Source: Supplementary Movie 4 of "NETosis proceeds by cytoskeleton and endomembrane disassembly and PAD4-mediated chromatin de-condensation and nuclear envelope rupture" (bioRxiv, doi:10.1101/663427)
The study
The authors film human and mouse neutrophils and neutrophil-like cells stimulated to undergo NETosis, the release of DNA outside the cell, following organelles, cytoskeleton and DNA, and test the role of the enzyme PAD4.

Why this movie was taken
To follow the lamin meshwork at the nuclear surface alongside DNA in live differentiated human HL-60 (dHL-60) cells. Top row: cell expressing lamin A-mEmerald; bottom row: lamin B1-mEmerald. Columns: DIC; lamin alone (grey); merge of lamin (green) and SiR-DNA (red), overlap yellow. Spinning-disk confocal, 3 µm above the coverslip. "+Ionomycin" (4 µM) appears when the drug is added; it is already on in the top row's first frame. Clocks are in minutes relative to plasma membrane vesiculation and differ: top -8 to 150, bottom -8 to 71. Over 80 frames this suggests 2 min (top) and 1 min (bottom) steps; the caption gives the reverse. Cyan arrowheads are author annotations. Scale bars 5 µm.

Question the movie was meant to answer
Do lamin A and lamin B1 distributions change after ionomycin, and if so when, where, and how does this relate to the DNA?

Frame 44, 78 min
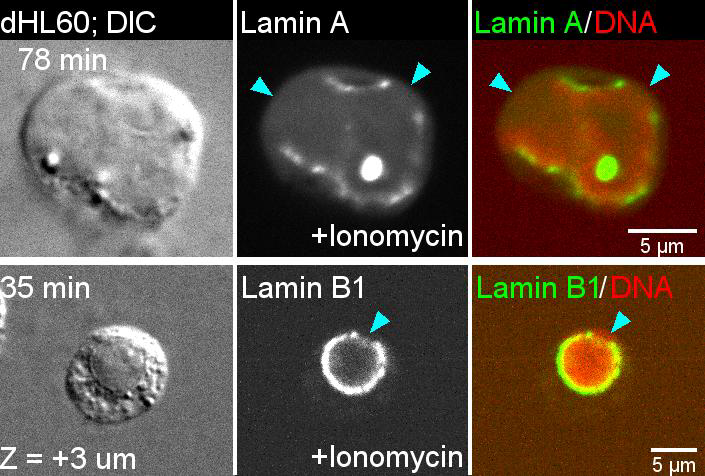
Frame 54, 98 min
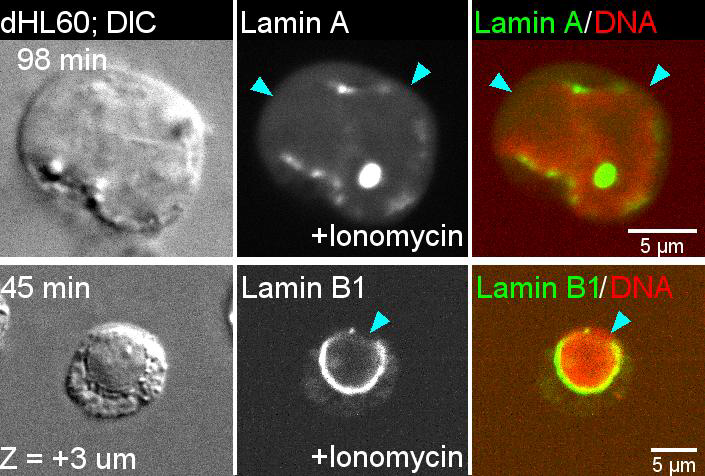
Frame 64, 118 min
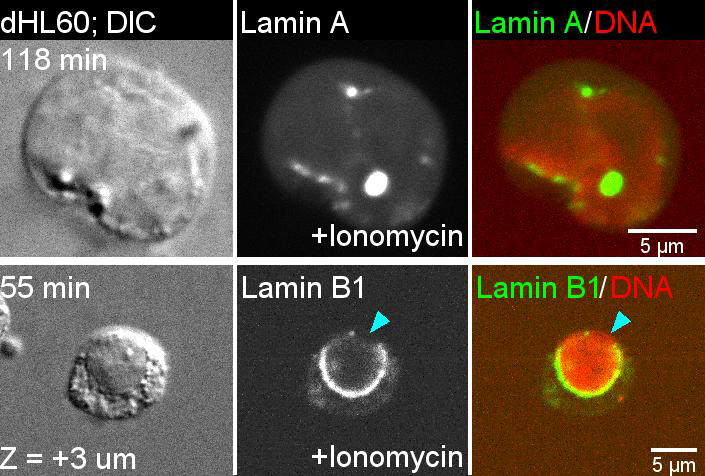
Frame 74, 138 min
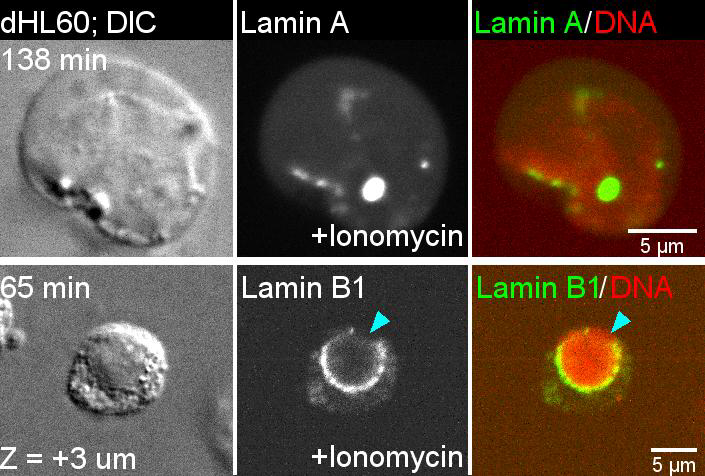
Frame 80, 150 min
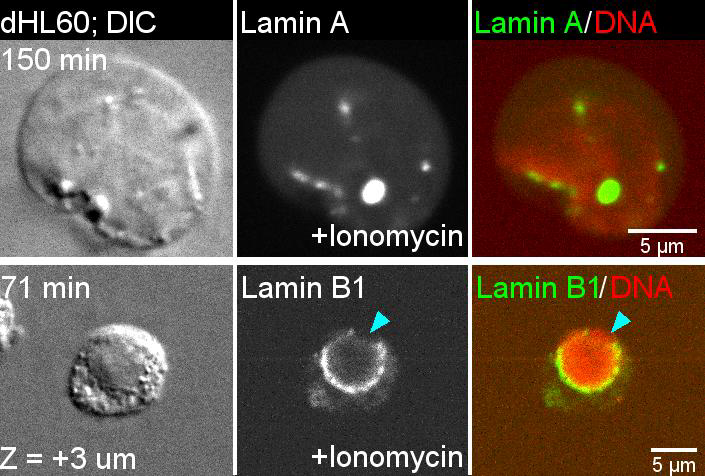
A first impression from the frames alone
Released chromatin seems to withdraw from, or thin in, the space it had invaded while staying dense at the surviving arc. Seen: DNA fills the upper side of the cell after release (about 52-64 min), but from about 78 to 150 min it thins there. The upper margin becomes a zone with lamin A haze and little DNA, while DNA along the lower arc changes less. Simple swelling and diffusion should even out the DNA rather than make it more uneven. Inference: the chromatin may contract as a tethered gel, separate from the cytosol, be cut by nucleases into pieces that leave, or move out of the plane as the cell gains height. Uniform bleaching does not fit the uneven loss.

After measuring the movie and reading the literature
Dying neutrophil-like cell swells away from its DNA
In this one cell, DNA that burst from the nucleus spread and then stopped at a nearly fixed edge while the cell went on swelling, so most of the empty margin at the top is new space and not space the DNA has left.

What could not be tested comes first. Only one focal plane was filmed, with no chromatin tracking, nuclease inhibitor or matched bleaching control. The cause is therefore open. The claim rests on one cell, with partial agreement in one of one further cell measured.

The first reader saw the upper part of the lamin A cell lose DNA from about 78 to 150 min on the movie clock while the lower arc stayed DNA-rich, and suggested withdrawal or thinning.

The uneven picture is real. DNA dye falls to 0.68 in the upper left and right lobe but 0.94 at the brightest arc. A DNA-poor margin with lamin A haze widens at the top from about 0.8 to 2.6 µm at three thresholds.

The upper DNA margin, however, does not withdraw. The cell drifts downward in the frame, which gives that impression. Against the lamin body the DNA top stays at 98-101 px from frame 48 to 78 while the cell top goes from 109 to 136. Against two DIC particles it is also steady from frame 58 (89-93 and 108 px) while the cell top gains 13.5-17.5 px. The upper margin is thus mostly newly made space.

Some measurements go the other way. At the left the DNA edge retreats late, and in-plane dye above the lamin body drops 21%. The cap brightens until about frames 55-60 before dimming, contrary to the first reader's timing.

The best explanation is continued swelling past a chromatin edge that has stopped. Lamin A haze dims by about the amount swelling would give, and upper-left DNA dims by the same factor as the haze. Cohesion or tethering of chromatin is a guess. Movement out of plane probably contributes, and some fragmentation is possible.

Elsewhere the support is mixed. In the Movie 6 ER cell the right DNA edge halts and the cell edge moves on at two rows, barely at a third, while on the left the DNA follows the membrane. A human PMN in that movie appears to fill evenly. Movies 13 and 18 show DNA-free cytosol without clear growth; Movies 2 and 7 give no test.

The source says DNA expands throughout the cytoplasm and draws it so. Fig 2D shows this cell only to about frames 41-44, with conflicting times; Fig S3 has no stimulated cells. The nearest opened paper has chromatin filling the cell until it bursts. What is left as new is the halted edge, in one cell clearly.

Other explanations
1. Contraction or withdrawal toward the arc. Seen against: upper edge fixed to three landmarks. For: late local retreat at the left columns. As main cause 0.08; as a minor local part 0.4.
2. DNA moving out of plane as the cell gains height at a fixed 3 µm plane. Untestable with one plane. Could explain the 21% in-plane loss and upper-left dimming, but not by itself a widening lateral gap beside a fixed edge. Contributing 0.6; sole cause 0.1.
3. Nuclease cutting or leakage. Not excluded for the late loss; no rise of SiR in the gap (about 4 counts). Contributing 0.15.
4. Bleaching or dye loss. Cannot alone give x0.94 at the arc beside x0.68 elsewhere. The lower-row cell's steady SiR (123-128, frames 40-76) is a weak control: other cell, partly saturated, exposure unknown. Sole cause below 0.05.
5. Display scaling, codec or drift. Three thresholds agree, background steady apart from dips near frames 10 and 58, drift removed with three landmarks. Sole cause below 0.05.

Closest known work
Nearest, opened in passages: PMC6138659 (Neubert 2018). PMA-treated human neutrophils; entropic chromatin swelling fills the entire cell, cell height rises, the membrane ruptures. Same: expansion after decondensation, rounding, height gain. Differs: there chromatin reaches the membrane. Left as new: an upper chromatin edge that halts while the cell outline moves on, in one ionomycin-treated dHL-60 cell.
PMC10418979 (opened in passages): A23187 or PMA; cell diameter and height rise, NET release set at chromatin volume = cell volume; fixed time points. Differs: assumes filling.
PMC5423591 (opened in passages): live ionomycin NETosis; reports pore formation and leakage of PI-positive material, a course different from PMA. Same: ionophore route differs from PMA swelling. Differs: in the passages read, no chromatin edge versus cell edge.
PMC9813678 (opened in passages): expansion microscopy; states chromatin fills the whole cell. Differs: fixed cells.
PMC7132277 (source's PNAS version): not available.

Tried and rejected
Movie 13 automated areas: neighbour cell and saturation corrupt the masks, so judged by eye only. Movie 6 single-row DIC edges in a check were unreliable; replaced by kymographs and four averaged rows, where row 125 still failed for DIC and left DIC edges at rows 50-80 were unstable. First DNA-free fraction used a fixed crop that cut off the drifting cell (fraction only; its gap values stand); redone relative to the lamin body. Lamin body alone as landmark was not trusted, so two DIC particles were tracked; particle A moves about 8 px relative to particle B from frames 44 to 80, mostly before frame 62, so the cell does deform. Withdrawal as the main cause was rejected.

